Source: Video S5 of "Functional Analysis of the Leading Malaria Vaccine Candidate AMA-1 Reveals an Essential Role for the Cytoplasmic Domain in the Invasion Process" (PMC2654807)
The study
The authors work on Plasmodium falciparum blood stages grown in human erythrocytes. AMA-1 is a transmembrane protein of the merozoite, the form of the parasite that enters erythrocytes. They use live video microscopy, tagged and mutated AMA-1, and R1, a small peptide that binds the AMA-1 ectodomain in a strain-specific way, to test what AMA-1 does.

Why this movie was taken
It is the R1-treated condition, to be compared with movies made without peptide. Live parasites and erythrocytes were filmed at 37°C and 5% CO2 in medium with 100 µg/ml R1. The parasites are of the 3D7 strain, either wild type or expressing 3D7-type AMA-1-GFP; the paper does not say which for this movie. Single greyscale panel that looks like transmitted light, with no fluorescence shown. 1 frame per second, 101 s; the clock in the upper left gives seconds. No scale is given.

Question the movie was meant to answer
How do merozoites and erythrocytes behave when they meet in the presence of R1, and does any step differ from untreated parasites?

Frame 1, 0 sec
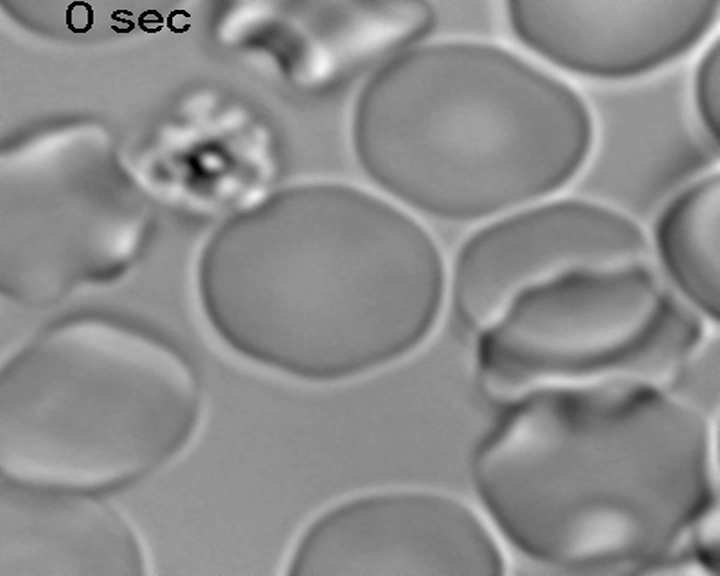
A mature *P. falciparum* schizont sits among uninfected erythrocytes and appears to be near the end of its cycle. It has divided into many small merozoites, seen as bright, knobbly bodies packed around a dark clump of haemozoin, the crystallised waste of haemoglobin digestion. The cluster is still compact and no merozoites are clearly free, so egress has probably not happened, although the enclosing host membrane is not resolved.

Normally, schizont rupture scatters merozoites onto nearby erythrocytes. From other work, a merozoite attaches, often makes the host membrane buckle, turns its apex toward the surface, forms a tight junction and enters within tens of seconds, driven by its actin-myosin motor. The erythrocyte may then crenate briefly.

AMA-1 is released from micronemes onto the merozoite surface, and R1 binds the ectodomain of the 3D7 form, so the peptide should meet its target once AMA-1 is exposed. The experiment asks which step then changes: attachment, host deformation, reorientation or entry.

Potential targets lie close by, including a smooth erythrocyte touching the schizont's edge. Several other erythrocytes are already folded or angular, so only new deformation following merozoite contact can be credited to the parasite.

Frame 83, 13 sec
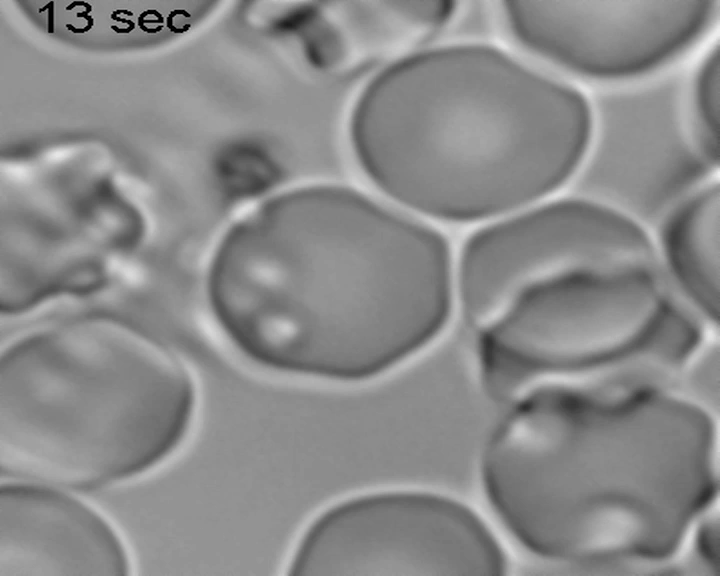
The schizont ruptures and its merozoites reach nearby erythrocytes within seconds, so R1 has blocked neither egress nor first contact here. At 2 sec the cluster is still largely packed, although a few pale bodies already overlie the folded erythrocyte beside it. It has opened by 3 sec, and by 5–6 sec the merozoites have scattered, leaving a dark haemozoin-containing residual body. In other work, proteases weaken the enclosing membranes, and pressure and membrane recoil throw the merozoites out, so this spread needs no motility.

Several merozoites land on or beside the already folded erythrocyte next to the schizont, which becomes deeply ruffled and indented as they arrive. This new deformation suggests that merozoites can still adhere and distort the host membrane with R1 present. The smooth neighbour gains at least two merozoites by 13 sec, and its outline turns slightly angular; they overlie or underlie the cell, so attachment is likely but unproven.

No entry is evident. In untreated parasites, reorientation and junction formation would follow, so the test is whether these merozoites go further.

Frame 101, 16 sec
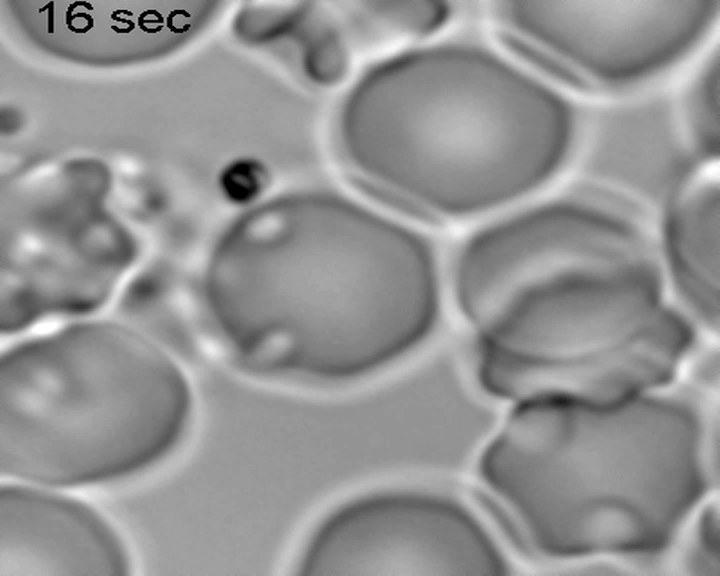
Merozoites are still engaging erythrocytes, and the host membranes keep yielding around them, but no entry is visible 10 seconds after dispersal. The erythrocyte beside the ruptured schizont stays deeply ruffled, and its lobes change shape from second to second. This continued remodelling fits repeated merozoite contact, although the cell was already folded before egress.

On the smooth neighbour, one merozoite-sized body persists near the upper margin from 14 sec and another near the lower margin, which looks slightly dented beside it at 16 sec. Their persistence favours attachment over chance overlap. Several more small bodies, probably merozoites, now lie in the gap between the two cells.

The focus shifts at about 15 sec and the haemozoin becomes sharp, so the fading of the middle body and the rounder outline cannot be read as detachment or recovery.

Adhesion and perhaps deformation therefore proceed with R1 present. Apical orientation and junction formation cannot be resolved here, and it is too early to call entry blocked.

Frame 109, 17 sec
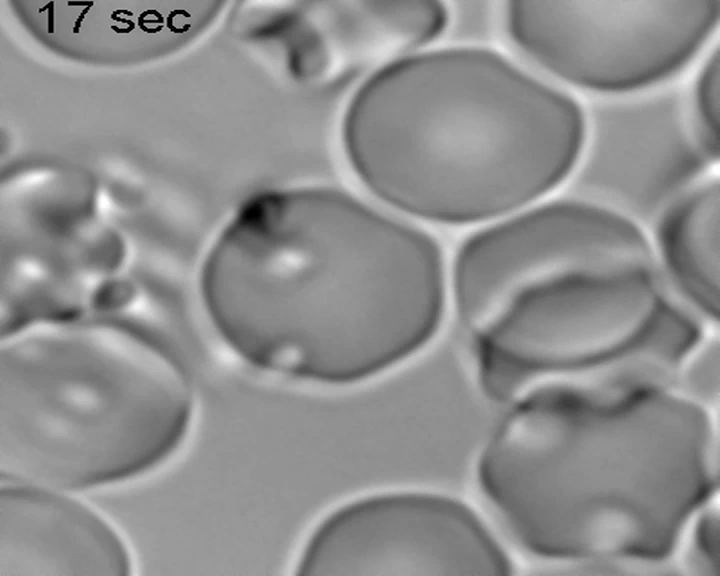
The merozoites are still engaging erythrocyte surfaces with R1 present, but none is seen entering. On the smooth neighbour, the upper merozoite-sized body now lies about a micron further in from the margin, while the lower one stays close to its slight dent. Because the two shift differently, rotation of the whole erythrocyte is a poor explanation. The upper merozoite has probably slid or rolled across the membrane, though a focus change contributes. Moving inward in this view is not invasion: no narrowing at a junction or progressive disappearance into the cell is visible.

The ruffled erythrocyte has changed its lobes again and is more rounded along its free edge, where a small merozoite-like body now stands out clearly. Its flexible spectrin-supported membrane is still being remodelled, probably by adhering parasites.

The haemozoin-containing residual body now overlaps the smooth cell's upper edge. It has no invasion machinery, so this is passive drift, and any distortion there cannot safely be credited to a merozoite.

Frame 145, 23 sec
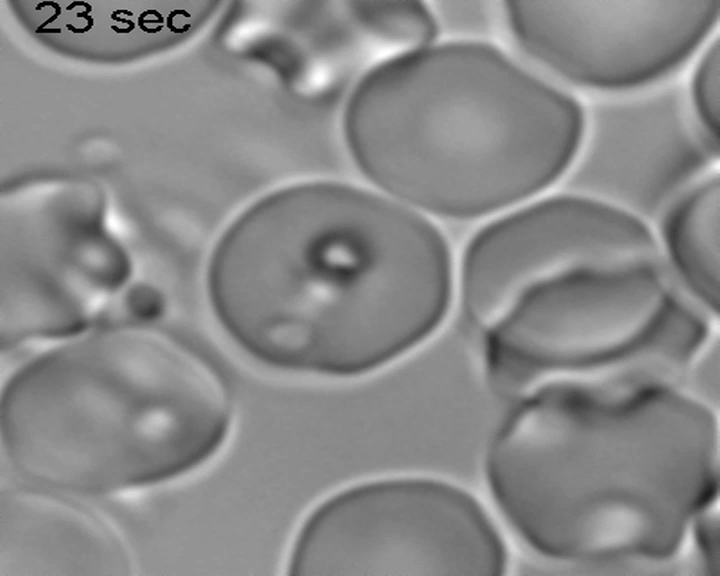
Merozoites are still moving over erythrocyte surfaces without visibly entering, 17 seconds after dispersal. On the smooth neighbour, the lower merozoite-sized body leaves the margin and now lies inside the outline, and the rim it had dented is smoother. That suits a shallow, reversible distortion, although focus also varies. The haemozoin residual body travels about 2–3 µm to overlie the cell's centre, showing that passive drift alone can carry material inward in this view. This weakens my earlier suggestion that the upper merozoite slid or rolled across the membrane.

The ruffled erythrocyte keeps remodelling, and its lobes merge into broader folds by 23 sec. A dark, roughly 1 µm body, probably a merozoite, persists at its edge and shifts outward with no sign of a constricting junction.

Several small bodies become distinct over the adjacent lower erythrocyte around 22 sec, but only one stays sharp, so they may be merozoites passing through focus. Contact and deformation persist with R1; whether apices engage remains unresolved.

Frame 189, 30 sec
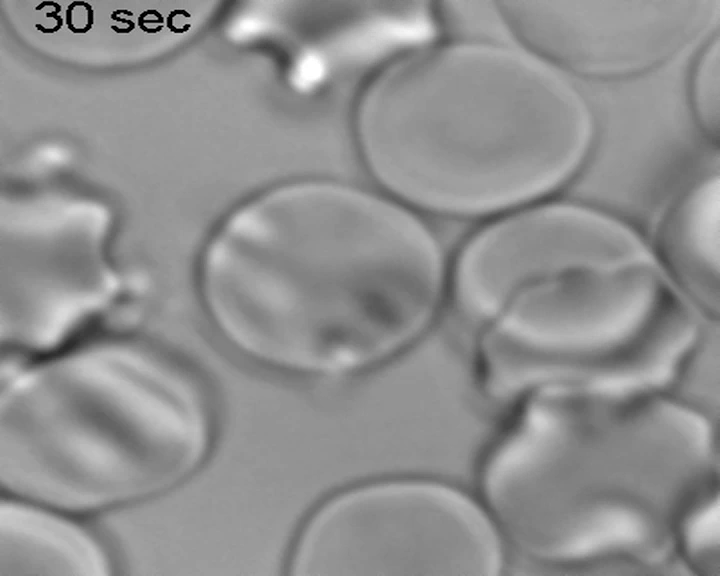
Merozoites remain on or beside erythrocytes with R1 present, and still none visibly enters 24 seconds after dispersal. The one at the edge of the ruffled erythrocyte stays a complete, roughly 1 µm body from 23 to 28 sec while the host lobe beside it pulls back and re-forms. By 30 sec the host edge reaches it as a narrow point, probably a membrane tether under adhesive tension; the abrupt refocus makes the cell's new scalloped outline hard to interpret.

On the smooth neighbour, the lower merozoite returns to the margin at 25–28 sec, with a small notch beside it. The residual body drifts the same general way, so flow or host rolling could explain this as well as parasite motility. Either way, the contact looks mobile rather than locked into a junction.

The sharp body on the lower erythrocyte persists through 28 sec, favouring attachment over my earlier suggestion of passage through focus. That cell's stripes at 30 sec may be membrane folds or defocus.

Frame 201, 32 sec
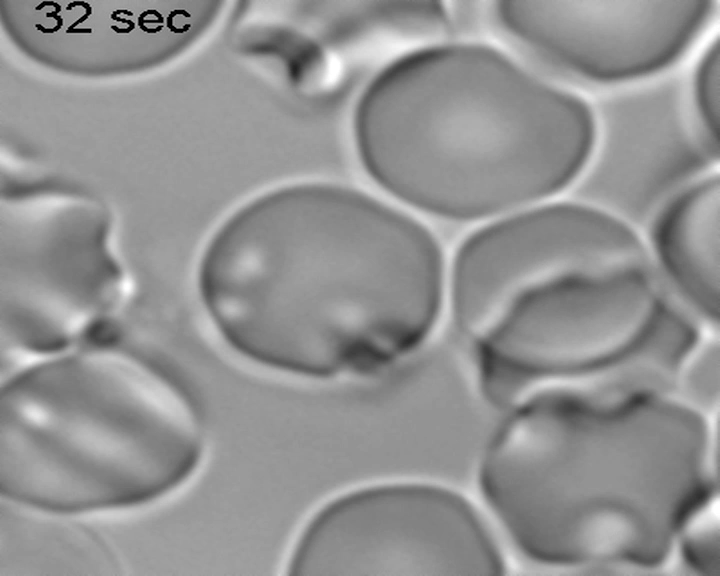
Merozoites and their hosts are still in unstable contact, and no parasite visibly enters in the 26 seconds since dispersal. The smooth neighbour now carries an irregular dent where the dark bodies, probably the residual body with a merozoite beside it, shift a little over a micron from inside its outline to the lower margin. They stay visible as they move, so they are more likely rolling with the host membrane or drifting than invading. Pale spots near the opposite margin also change place, which suggests the host surface is still being distorted, though refocusing reverses the contrast.

The ruffled erythrocyte keeps its pointed lobe, while a dark merozoite-sized body now lies beneath it, in the gap with the lower erythrocyte. It may be touching both cells, and it shows no constriction or progressive shortening.

The lower erythrocyte's stripes persist to 32 sec, but they do not clearly report folding. Streaks with a similar slant crossed the smooth neighbour at 30 sec, and out-of-focus merozoites in the open medium were drawn out the same way at 6–7 sec, so some stripes are probably merozoites above or below this cell. Merozoites can therefore probably still reach and deform hosts with R1 present, but junction formation remains unresolved.

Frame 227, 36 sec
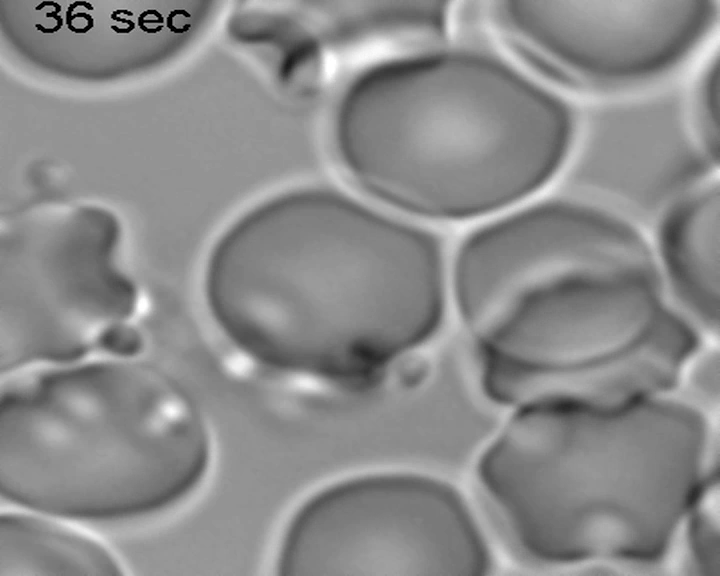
Merozoites keep a mobile hold on their hosts 30 seconds after dispersal, and none visibly enters. In untreated parasites in other work, entry is often under way by this time, so the lack of progress fits a block after attachment, though one movie cannot prove it.

On the smooth neighbour, pale spots travel inward and then down toward the lower margin, where a bright body and a complete, round merozoite-like body stand outside the outline at 36 sec, beside the residual body. My earlier reading of the spots as host distortion now looks less likely: they are probably merozoites out of focus, carried as the cell rolls or drifting across it.

The lower erythrocyte's stripes break up at 33 sec and are gone by 34 sec, and discrete spots stand in their place by 36 sec. The stripes were therefore probably merozoites seen out of focus on this cell's surface rather than folds in its membrane, although a brief fold cannot be excluded. The merozoite in the gap moves with the ruffled cell's edge, favouring firm adhesion there, without shortening or constriction.

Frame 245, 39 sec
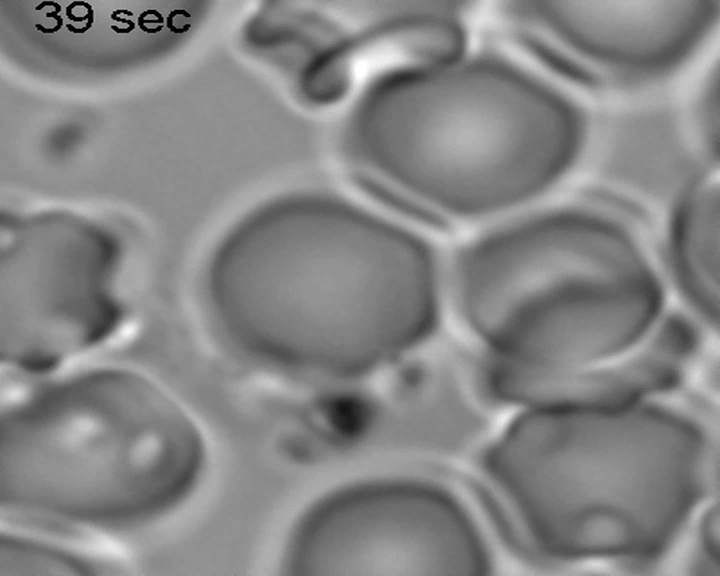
The merozoites' contacts remain loose, and some material now comes away from the smooth neighbour instead of entering it, 33 seconds after dispersal. The residual body leaves the lower margin between 38 and 39 sec and lies about 1–2 µm clear, with a small, probably merozoite, body beside it. The pale spots inside the cell's outline persist to 38 sec and are gone by 39 sec, leaving a smoother, rounder cell. They vanish without a constriction or vacuole, so they have probably rolled under the edge or out of focus. The round merozoite near the margin stays outside and complete.

The merozoite in the gap below the ruffled erythrocyte blurs at 37 sec and is lost by 38 sec, weakening my earlier reading of firm adhesion; this is too abrupt to count as entry. That host remains scalloped, while two pale bodies persist over the lower erythrocyte. Weak attachment without a stable junction fits, but neither AMA-1 binding nor apical contact is visible.

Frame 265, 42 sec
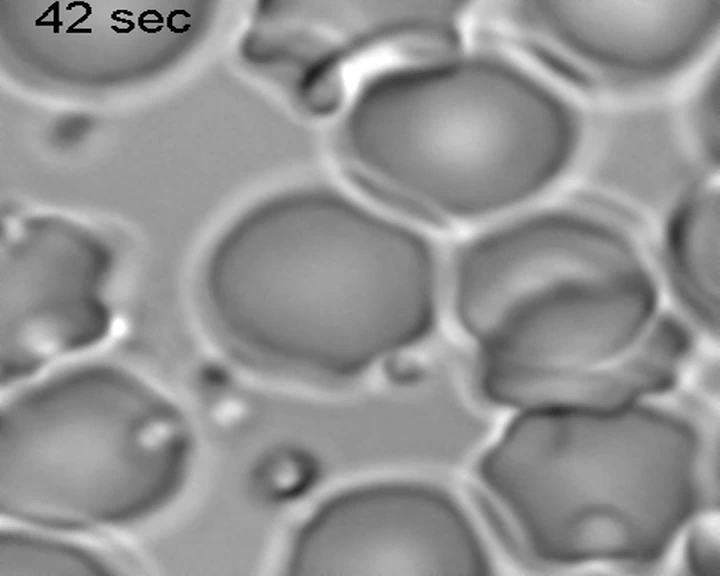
Merozoites and egress debris keep loosening from the smooth neighbour, and 36 seconds after dispersal none visibly enters. The residual body drifts another 2–3 µm into the open space between cells; its dark crystal becomes a ring with a pale centre at 41 sec, probably through tumbling or focus, since haemozoin would not dissolve so quickly. A pale, merozoite-sized body also leaves the smooth cell's margin for the gap, while a dark round one becomes distinct near that margin from 40 sec. Both remain outside, so any hold they had on the host was probably weak.

One merozoite is more persistent: the round body by the smooth cell's lower margin blurs at 40 sec but is whole again at 42 sec, next to a shallow notch. This favours continued adhesion, without shortening or constriction.

The lower erythrocyte now shows only one clear pale body, close to its edge, and the ruffled cell's free edge has fewer, broader scallops. That may be partial relaxation, not the recovery that follows entry.

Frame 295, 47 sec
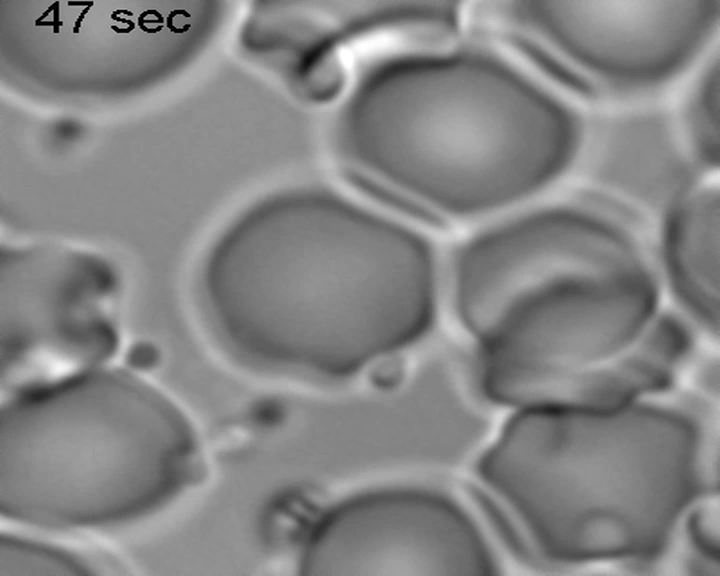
Merozoites are still pulling on and indenting erythrocyte membranes, but 41 seconds after dispersal none visibly enters. One may now be reorienting. On the smooth neighbour, the persistent merozoite lies with its long side along the margin at 42–43 sec; by 47 sec it has rounded up, with a narrower, paler end reaching toward the host and its blunt end facing out. It is probably turning its apex to the surface, the step that normally precedes junction formation, though focus varies. Its notch stays shallow. A dark body near the same margin slips about 2 µm into the gap.

The clearest deformation is on the lower erythrocyte: its pale body, inside the outline until 44 sec, reaches the margin at 45 sec. The host edge notches around it at 46 sec and is drawn into a small point by 47 sec, with another pale body just outside. This outward shift is the reverse of entry, and the local distortion makes a real adhesive contact more likely than overlap.

The ruffled erythrocyte's free edge hollows deeply again, so my suggestion of relaxation no longer holds. The residual body drifts onto another erythrocyte at 43 sec, passively.

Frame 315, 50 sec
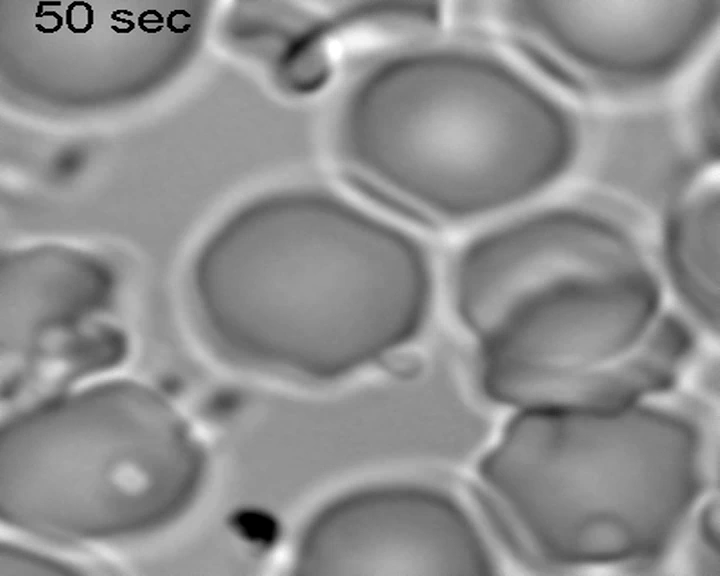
Merozoites keep rolling over and tugging on host membranes, and 44 seconds after dispersal none has visibly entered. On the lower erythrocyte, the pale body fills a cleft at the margin at 49 sec, then a similar body lies about 2–3 µm inside the outline by 50 sec, and the notched rim has rounded out. If it is the same merozoite, that shift is far too fast for invasion, which takes many seconds in other work, and no junction-like constriction appears. It has probably rolled across the surface, or the host has turned, while the elastic membrane sprang back. A second pale body stays at the margin.

On the smooth neighbour, the persistent merozoite remains outside. Its notch is shallower and the body looks more elongated, perhaps drawn along the edge by a narrow attachment, though focus also changes.

The ruffled erythrocyte's hollow closes into a new lobe, while the round body beside it moves away toward the lower cell, suggesting that contact was loose. Adhesion with R1 remains repeated and reversible.

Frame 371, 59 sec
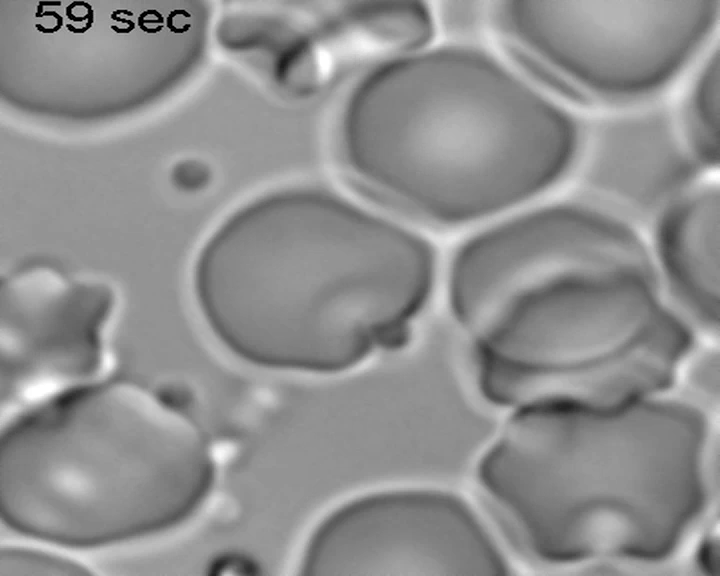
The merozoite on the smooth neighbour switches abruptly from a quiet hold to strong deformation of its host. It stays in its shallow notch until 58 sec with little net movement, and at 56–58 sec a narrower end, probably the apex, points at the erythrocyte. One second later it lies about 1 µm further in, at the mouth of a deep cleft, with a curved fold running into the cell. Focus shifts then too, but the outline itself has changed, so the indentation is probably real.

Quiet contact followed by a sudden pull suggests that the parasite has attached by its apex and is now exerting force. In other work, strong deformation is lost when the merozoite's actin is blocked, and R1 leaves it intact (PMC4344246). The parasite still looks whole in the cleft, with no visible constriction, so this is not yet entry.

On the lower erythrocyte, the pale body wanders several microns within the outline, toward the rim and back, which suits rolling or host turning rather than invasion. Other small bodies gather beside its margin, and one near the upper gap drifts freely. A further erythrocyte, near the overlapping pair, holds a pale body in a dent, but it was there before egress, so it is not a contact made by these merozoites.

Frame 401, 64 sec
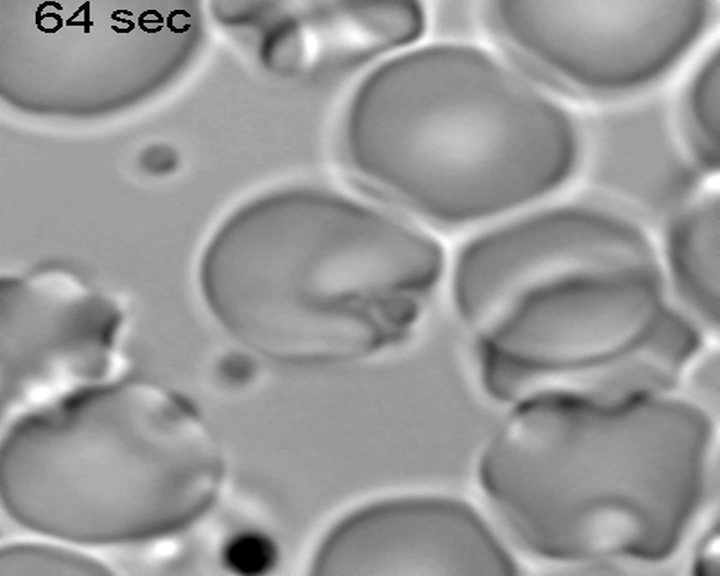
The smooth neighbour's membrane is folding ever more deeply around its merozoite, 58 seconds after dispersal. The cleft lengthens each second from 59 to 64 sec, until branching folds run about 3–4 µm into the cell, close to its middle, and the host's lips close in around the parasite. Steady growth while the other cells stay comparatively sharp confirms that the indentation is real. The merozoite shifts inward by only about a micron, much less than the folds spread, so the host is being wrapped or pulled around it, probably by adhesion and perhaps by parasite motor force. No constriction or vacuole is visible, although the folds could hide a junction.

A second merozoite, dark and round on the lower erythrocyte's upper rim, sinks into a dent at 60–61 sec. From 62 sec only a flat dark cap remains, with a curved fold beneath. It may be nestling into the membrane or rolling out of view; entry is not shown.

Strong host deformation thus continues with R1 present, pointing to any block lying later. Another merozoite-like body floats free in the gap.

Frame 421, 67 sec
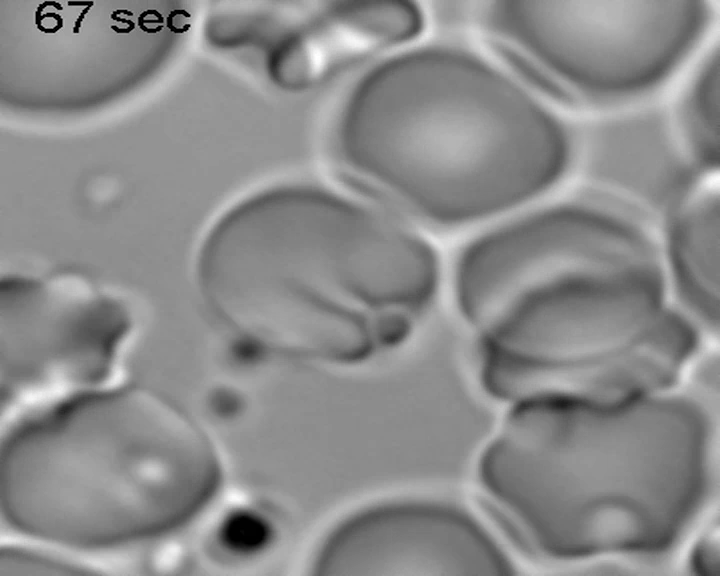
The lower erythrocyte releases the merozoite that had sunk into its upper rim, so that contact ends in detachment rather than entry. The dark body bulges back out as a whole, round parasite at 65 sec. By 66 sec it has probably joined the other free body in the gap, and the host rim has sprung back smooth. The flat cap I described at 62–64 sec was therefore a shallow, reversible lodging. One of the two free bodies touches the smooth neighbour's margin at 67 sec, perhaps a fresh contact, though their paths could be swapped.

On the smooth neighbour, the branching folds resolve into two narrower creases running into the cell, and the host lips round up around the merozoite. The parasite stays whole at the cleft mouth and moves no further inward, 61 seconds after dispersal. The host membrane is thus deeply buckled without detectable parasite advance, which fits a block after deformation with R1 present, though a junction could not be seen here.

